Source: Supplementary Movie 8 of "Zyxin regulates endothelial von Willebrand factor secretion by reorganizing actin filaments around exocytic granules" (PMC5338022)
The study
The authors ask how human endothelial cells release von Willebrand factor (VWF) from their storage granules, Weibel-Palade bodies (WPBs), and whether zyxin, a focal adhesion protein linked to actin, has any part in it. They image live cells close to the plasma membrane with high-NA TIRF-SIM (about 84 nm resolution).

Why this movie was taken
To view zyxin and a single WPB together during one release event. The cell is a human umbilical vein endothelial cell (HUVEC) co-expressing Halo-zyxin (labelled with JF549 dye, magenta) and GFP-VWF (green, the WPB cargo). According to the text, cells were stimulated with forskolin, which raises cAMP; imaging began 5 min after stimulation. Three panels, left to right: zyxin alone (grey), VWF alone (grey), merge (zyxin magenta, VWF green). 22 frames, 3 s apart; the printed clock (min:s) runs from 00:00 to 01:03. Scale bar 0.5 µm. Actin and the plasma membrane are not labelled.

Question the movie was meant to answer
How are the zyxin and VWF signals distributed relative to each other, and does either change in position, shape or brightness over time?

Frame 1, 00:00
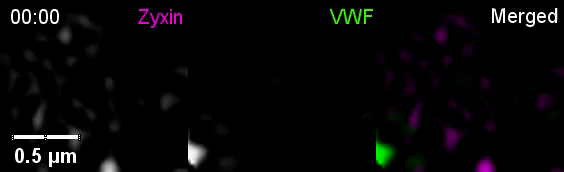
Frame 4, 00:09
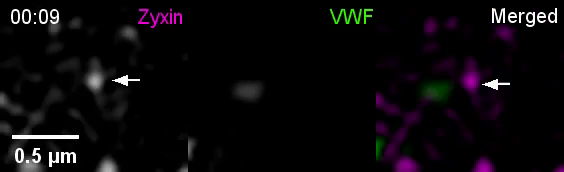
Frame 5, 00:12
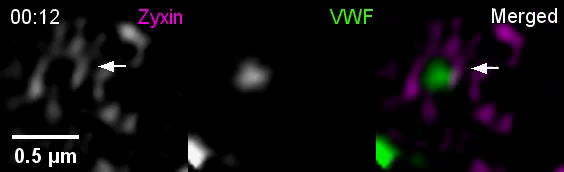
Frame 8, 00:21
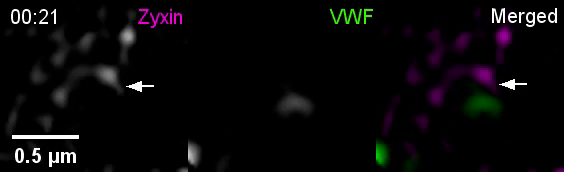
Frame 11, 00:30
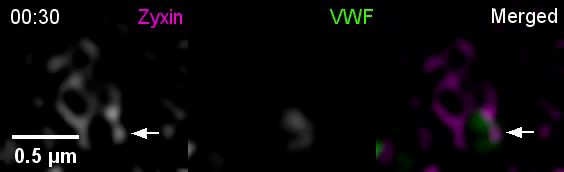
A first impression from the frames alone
Zyxin keeps company with the organelle for more than 30 s before visible release. Seen: zyxin lies against or near the VWF from 00:03, partly frames it at 00:12, caps it at 00:21, touches it at 00:24 and flanks it at 00:30-00:36. The sixfold VWF jump comes only at 00:39. My earlier measurement put zyxin within about a third of a micrometre of the organelle at 1.4-4.7 times the rest of the field before the burst. Known: actin coats often assemble after fusion to expel cargo, but actin frameworks around WPBs before fusion have also been reported after cAMP stimuli. Inference: zyxin may be part of a pre-fusion framework or of the cortex that holds the organelle. The association is loose and does not beat chance in every frame.

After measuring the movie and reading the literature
Zyxin lies loosely near granule before release
In one filmed event, the protein zyxin lies loosely beside a clotting-factor granule on and off for about 36 seconds before the cargo bursts out, but the link is barely stronger than chance and nothing in the movie shows when the granule fused with the cell surface.

What cannot be tested comes first. Movie 8 is one event, with no fusion reporter and no actin label, and none of the four other movies opened has both zyxin and a granule label. A pre-fusion scaffold is therefore neither shown nor excluded.

The timing is seen. VWF rises 5.8-fold between 00:36 and 00:39. Zyxin within 150 nm of the granule is at least 1.98 times distant zyxin in 9 of the 12 frames from 00:03 to 00:36; at 00:09, 00:21 and 00:36 it is 0.97-1.30. Bright zyxin touches the VWF in 5 of 12 frames and lies within 0.10 um in all. So zyxin is nearby, not continuously attached.

Specificity is weak. Only 1 of 12 frames beats random placement. Of displaced tracks, 42%, 32% and 17% do as well at 50, 100 and 150 nm; only at 250-330 nm is the real position unusual, on few overlapping offsets. Zyxin from other pre-release frames fits equally well (p=0.94, 0.45, 0.065 at 100, 150, 250 nm). A cropped VWF neighbour that does not visibly burst also has raised zyxin in 6 of 12 frames. Field-wide zyxin change exaggerates before/after contrast. A side patch of actin-framework zyxin is my best reading (55%); an incidental zyxin-rich region is close (35%).

The authors take rounding as fusion. In Supplementary Fig. 4 brightening follows by about 18 s, and Movies 1 and 5 also round before bursting, by eye. Fig. 3a panels -9 to +3 s resemble, after rotation, movie frames 1, 2, 3, 5 and 14. That would place time 0 at 00:12 and "+3 s" at 00:39, omitting the wait. Five of seven panels match by eye; a numerical match could not be run, and rough distances against the printed bars differ. If time 0 is fusion, 9 s is pre-fusion and 27 s follows (45%). Against this, the neighbour brightens in the same frame, the area barely grows, there is no clear rod-to-round change, and the granule elongates again.

The paper already reports zyxin at 54% of 53 events, 12+/-4 s before fusion, and cites this movie. Left as new are only the 36 s to visible release in one event and the apparent montage gap. Other groups place ring formation after fusion.

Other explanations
These concern two questions and are not exclusive.
WHY ZYXIN IS NEAR. Incidental: a zyxin-rich cortical region that the granule happens to enter (about 35%). For: 17% of offset tracks score as well at 150 nm, time shuffle p=0.45, neighbour ratios above 1.25 in 6 of 12 frames. Against: rarity at 250-330 nm; regional rise coincides with the granule's appearance. Focus, bleaching or SIM reconstruction as the whole cause (about 10%): field zyxin changes about threefold, reviewers raised pattern noise; against, the near/far ratio is computed within each frame.
WHEN FUSION HAPPENED. Wholly pre-fusion wait, fusion at about 00:39 (about 35%): VWF stays low and small until then; against, the authors' apparent time 0 at frame 5. Brief or failed fusion at 00:12, then full release at 00:39 (about 20%): fits re-elongation; no marker. 
IS THE MOVIE IN ORDER. Misordered or inserted frames (under 5%): zyxin correlations 5-6 0.36, 13-14 0.47, 14-15 0.39, but 5-14 0.06, and a smooth VWF path. Against continuity: some adjacent pairs correlate poorly too (11-12 0.07, 16-17 0.14, 18-19 0.13, 20-21 0.04, 21-22 -0.02), so a low value alone does not prove a gap.

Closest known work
Nearest: PMC5338022 (source, opened). Same: zyxin near the WPB before release, this very movie. Different: its lag is to fusion (12+/-4 s, all within 18 s); the movie gives 36 s to visible release. Left as new: only that longer interval in 1 event, and the apparent omission of frames in Fig. 3a. 
PMC6166140 (opened by keyword): its authors find rings form de novo after fusion, and say Han et al. report remodelling before fusion; no zyxin imaging in passages read. PMC13200706 (opened by keyword): rings/coats form post-fusion to aid VWF expulsion; zyxin cited only as a proposed cortical remodeller. PMC8794916 (opened by keyword): zyxin only in the reference list. PMC9167223 (abstract only): Slp2-a collects at one WPB tip before fusion, a different protein. No other zyxin-WPB imaging paper in five searches.

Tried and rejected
Frame 5 brightening as pore opening: rejected, neighbour brightens too. Zyxin following the granule frame by frame: not supported by time shuffle. Neighbour as a clean negative control: it is cropped, and has zyxin above 1.25 in 6 of 12 frames. Misordered movie: unlikely by continuity. Fig. 3a match at 25 degrees: poor; 55 degrees good by eye. Movie 9 as a repeat: rejected, no granule label, and file (38 frames, about 1 s clock) disagrees with its caption (12 frames at 3 s).

